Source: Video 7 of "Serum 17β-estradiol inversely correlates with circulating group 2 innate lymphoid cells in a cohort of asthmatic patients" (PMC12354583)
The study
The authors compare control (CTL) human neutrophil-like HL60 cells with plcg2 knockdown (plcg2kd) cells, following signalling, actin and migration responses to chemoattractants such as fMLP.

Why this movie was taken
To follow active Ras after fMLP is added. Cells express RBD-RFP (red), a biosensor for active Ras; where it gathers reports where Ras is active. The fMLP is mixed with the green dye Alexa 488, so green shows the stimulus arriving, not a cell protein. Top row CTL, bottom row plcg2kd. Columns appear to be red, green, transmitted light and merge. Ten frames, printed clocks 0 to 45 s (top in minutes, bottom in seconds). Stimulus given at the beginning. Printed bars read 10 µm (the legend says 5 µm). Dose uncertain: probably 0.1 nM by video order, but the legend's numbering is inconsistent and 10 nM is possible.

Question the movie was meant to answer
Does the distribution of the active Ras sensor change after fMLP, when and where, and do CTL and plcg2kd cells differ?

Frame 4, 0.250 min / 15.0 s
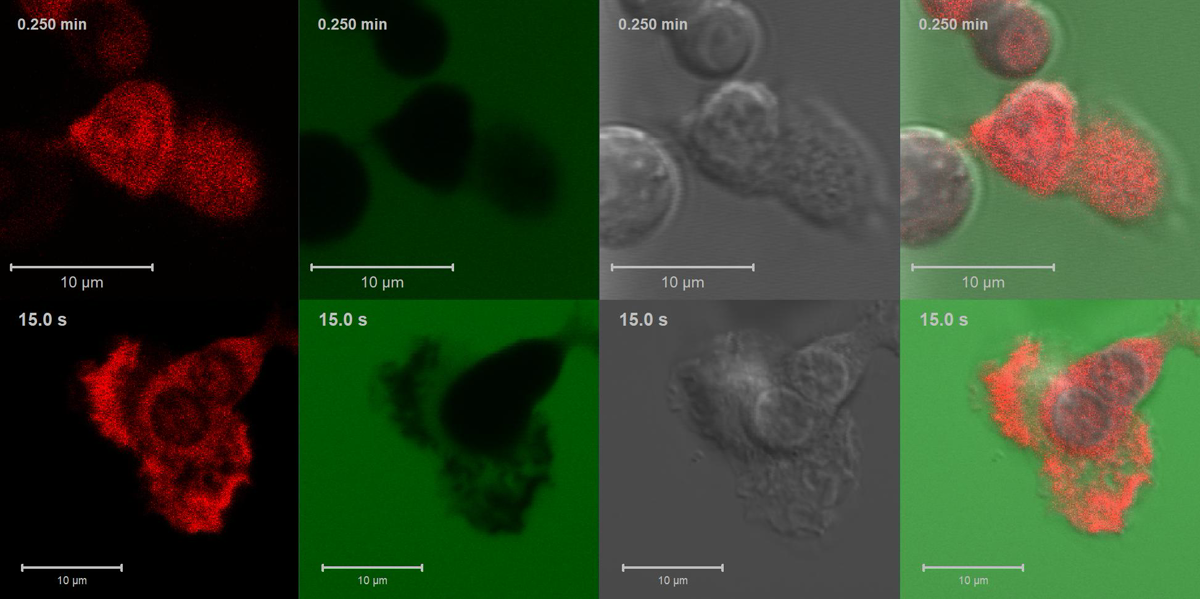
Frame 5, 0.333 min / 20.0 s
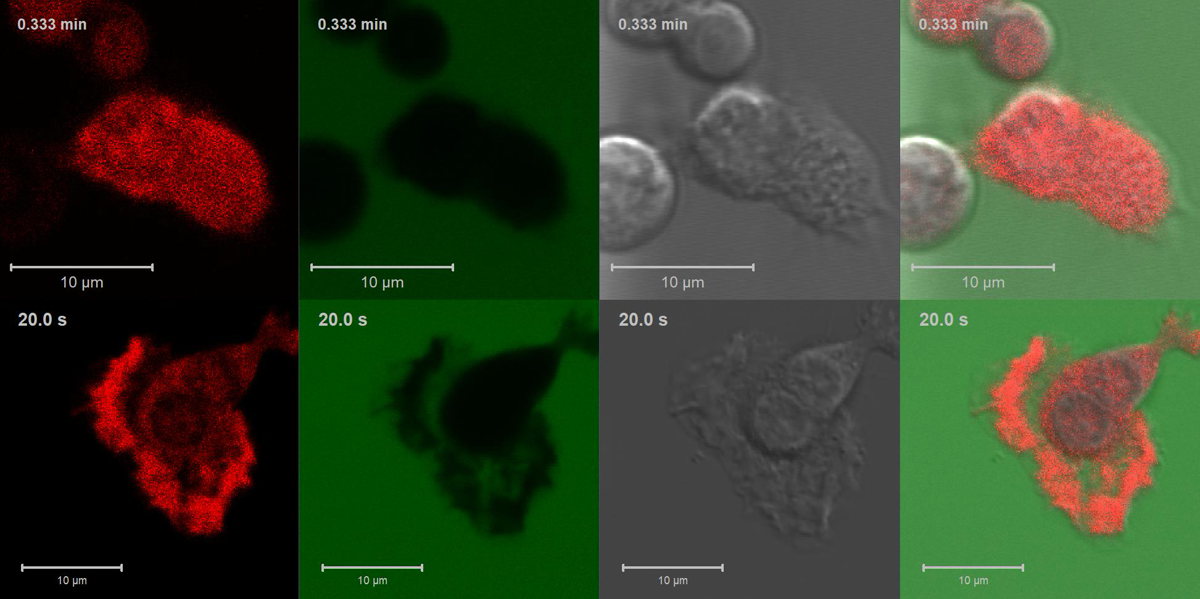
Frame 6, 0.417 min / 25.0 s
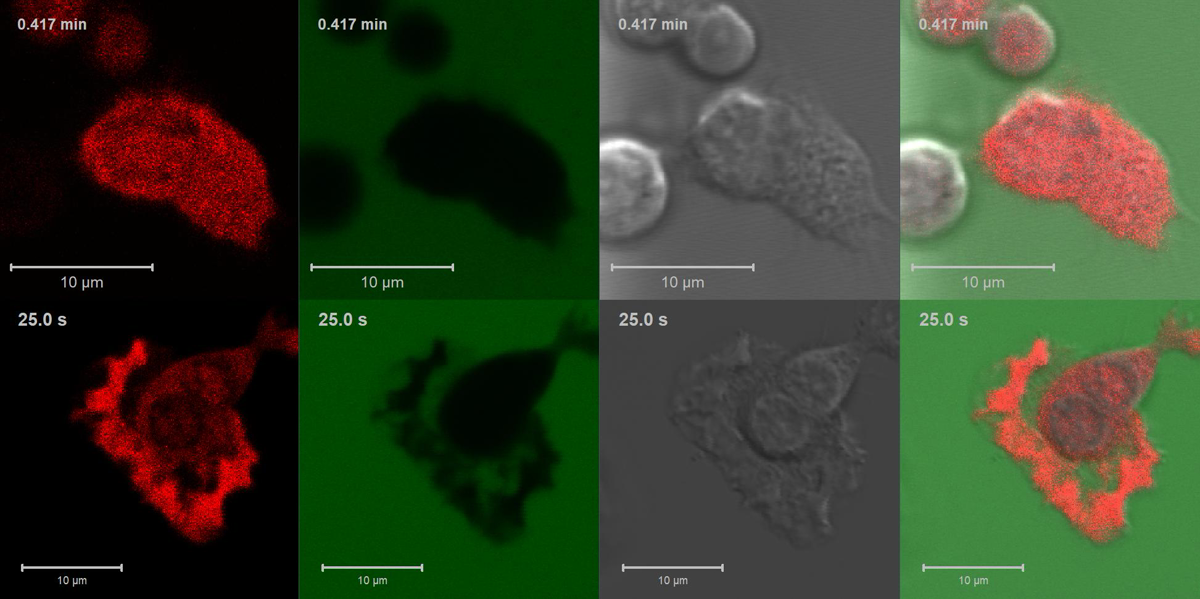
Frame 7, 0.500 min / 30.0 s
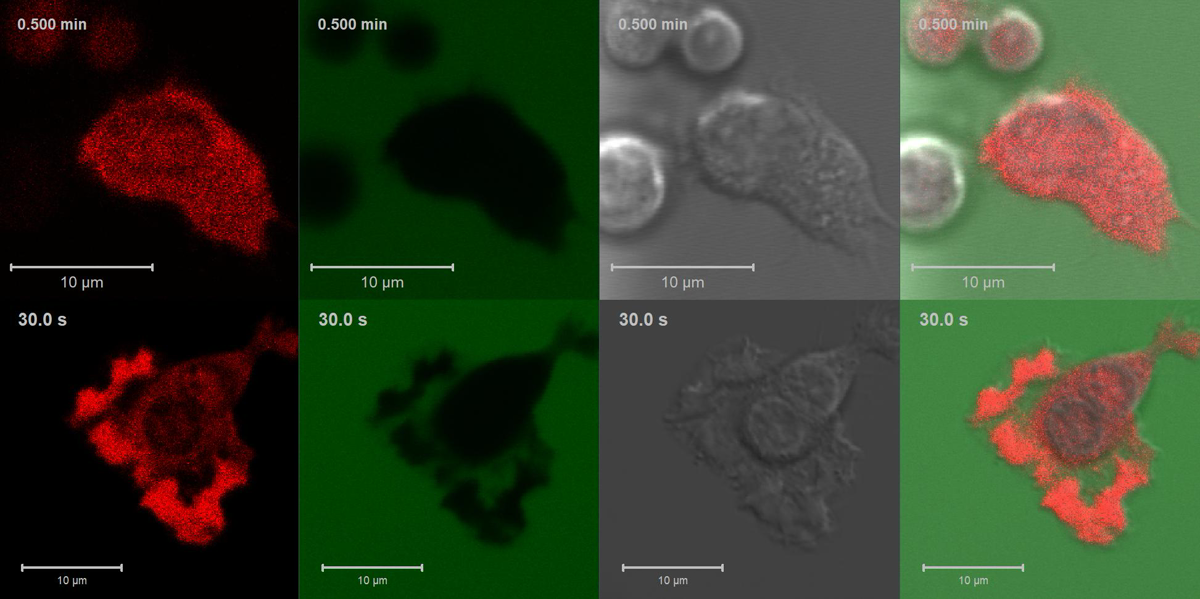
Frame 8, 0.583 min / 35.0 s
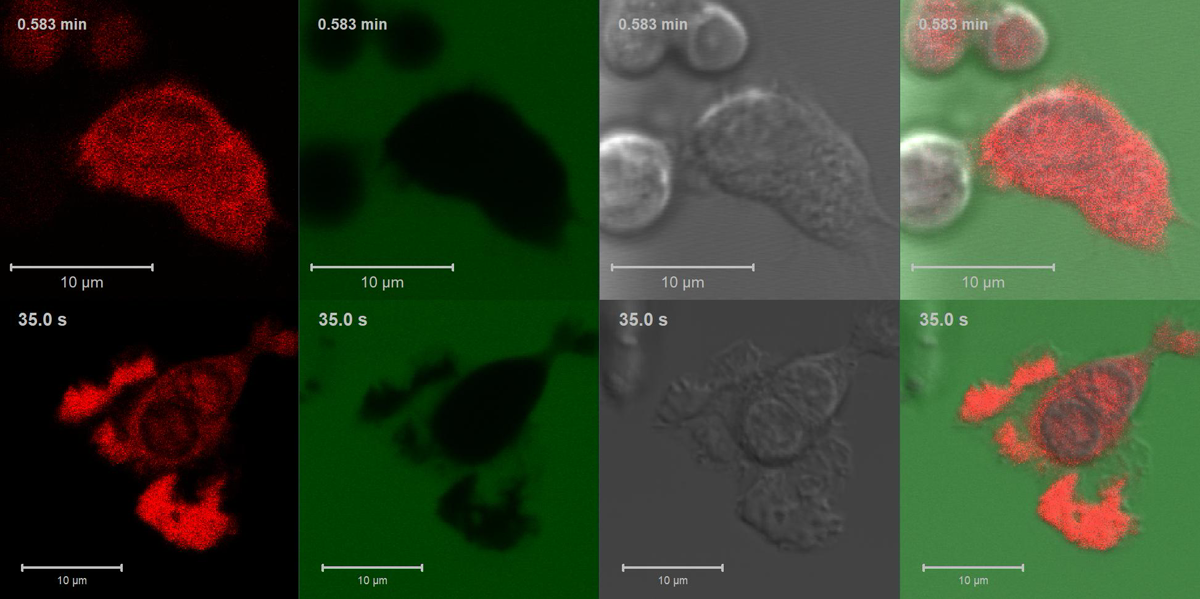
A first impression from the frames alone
Knockdown cell gathers the active-Ras sensor at its lamella and keeps it there, while the control sensor stays diffuse. Seen: at 0 s RBD-RFP is strongest around the larger nucleus. By 15 to 20 s the outer lamella outshines that cytoplasm (earlier notes: about 0.4, then 1.5, then 2 times) while the cell body dims, and the enrichment lasts to 45 s. The cell body excludes dye at least as fully as the lamella yet is dimmer, so thickness alone is a poor explanation. The control cell shows no sustained rim. Known: fMLP receptors activate Ras through Gβγ, and RasGAPs normally end the response. Inference: losing PLCγ2 may leave Ras less inhibited, possibly through weaker calcium-dependent RasGAP recruitment. There is one main cell per genotype, with different starting shapes and shifting focus.

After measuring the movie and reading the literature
Active-Ras sensor gathers in knockdown cell's spreading edges
After a very low dose of bacterial attractant, one neutrophil-like cell with little PLCγ2 moves its active-Ras sensor from around the nuclei into its spreading edges and keeps it there to the end of the 45-second movie, a result the paper that made the movie already reports.

The tests that would settle the cause are missing: no RBD movie carries an inert reporter, a membrane marker or a binding-dead sensor, and I found no rescue. This movie has one main cell per genotype.

A neutrophil that senses fMLP switches on Ras at its membrane, and a sensor that binds active Ras should leave the cytoplasm for extending edges. In 1 of 1 knockdown cell it does. At 0 s the sensor is brightest around the nuclei (124) and weaker in the lamella (75). By 20-35 s the lamella reads 101-107 and the perinuclear zone 61-67; the ratio rises from 0.60 to 1.5-1.8 and is 1.59 at 45 s. Total signal is nearly conserved and the nuclei stay level, so bleaching is excluded. Three of ten frames lie in a higher plane and are dropped. Refocusing may inflate the first jump, but the rise continues afterwards. Where lamella and body exclude dye equally, the lamella carries about three times more sensor. This argues against thickness alone, but not against organelle crowding or folded membrane.

The one main control cell forms no strong rim but is not inert: its cytoplasm loses 12-14% of relative signal, against 44-48% in the knockdown at 25-45 s. It was compact, touched neighbours and met a different dye course. At 10 nM (Video 6), 1 of 1 control cell forms a clear ring, a larger rim change than in its knockdown partner, whose narrow rim is nearly flat. That knockdown cell does gather sensor in protrusions, about 1.5-fold. So the contrast is limited to the low dose, one pair. Related sensors are mixed: the PIP3/membrane ratio doubles in the Video 8 knockdown but not cleanly in Video 9; CAPRI-GFP stays flat in one knockdown cell, a weak control.

The named source is an asthma paper. The true source, PMC12354650, describes this movie: 'clear PM translocation of RBD-RFP followed by sustained localization at expanding protrusion sites' at 0.1 nM, with three pull-downs and four cells per genotype. Figure 3 could not be displayed. Figure S1 shows weaker low-dose calcium in knockdown cells, which fits the authors' calcium-CAPRI route. However, they see no CAPRI translocation at 0.1 nM in either genotype, and capri-kd cells are reported to respond only transiently at low dose. The route remains inference.

The redistribution is confirmed in one cell and already published. Interest as a new lead is low.

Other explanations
1) Accessible cytosolic volume: nuclei and granules fill the body, so any soluble protein could look brighter in the lamella. For: r 0.91-0.97 with excluded volume; no inert marker. Against: perinuclear signal was 124 at 0 s and halves while nuclei stay level. CAPRI-GFP in 1 KD cell stays flat (edge/interior 1.04-1.24), but CAPRI is not inert and that ratio misses broad protrusions, so this is weak. Sole cause about 10%.
2) Focus: 3 of 10 frames are plainly higher planes and the 0 s plane may be too. Against: ratio still rises 1.07 -> 1.76 over 15-35 s at stable focus. Sole cause about 4%; probably inflates the 0-15 s jump.
3) More membrane per pixel in ruffles: ruffling is visible. PIP3/membrane in Video 8 KD rises 1.00 -> 2.04 (marker saturation 12% at start), CTL 1.00 -> 1.27 -> 0.91; Video 9 KD 0.98 -> 0.72 -> 1.19 -> 1.10, against a clear gain. Contribution about 20%.
4) Shape, not genotype: KD began spread, CTL compact beside neighbours; a CTL cell also gathers RBD in protrusions at 10 nM. About 25% for the contrast.
5) Unequal stimulus: KD dye peaked earlier and higher, then fell. About 10%.

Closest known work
PMC12354650 (opened): nearest, with the same movie, finding and proposed mechanism. Nothing of the first reader's claim is left as new; my mass balance and matched-dye measurements are only checks.
PMC9630474 (opened in passages): review. capri-kd neutrophils and c2gapA- Dictyostelium are more sensitive and protrusive; active Ras accumulates at the fronts of chemotaxing Dictyostelium. Differs: loss of CAPRI itself; at 0.1 or 10 nM capri-kd Ras activation is transient, because other RasGAPs act, which sits uneasily with CAPRI loss alone explaining sustained sensor at 0.1 nM.
PMC8362602 and PMC13163001 (not opened; titles and openings only): RasGAPs in chemotaxis and adaptation.
The authors' earlier plcg2kd paper (reference 20) was not found in the searches.

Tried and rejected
A check failed on import. The narrow-edge ratio detects the CTL 10 nM ring but is flat for KD in Video 6, because broad protrusions count as both edge and interior; protrusion/body segmentation used instead, with the flat results still reported. In a check the 'sum ratio' values (up to 31) are unstable for tiny protrusion masks and were discarded; only matched-exclusion means are used. The same call's >80% exclusion test in Video 6 KD had too few protrusion pixels (58 and 104 at 52-58 s: 175 and 174 vs 97). Frames 2, 3, 9 of the KD cell rejected for focus. CTL Video 6 has 1.7% saturated pixels and focal drift, so its larger rim change than KD is reported but not taken as a genotype effect. Video 9 PIP3/membrane result came out mixed and does not support the reading.

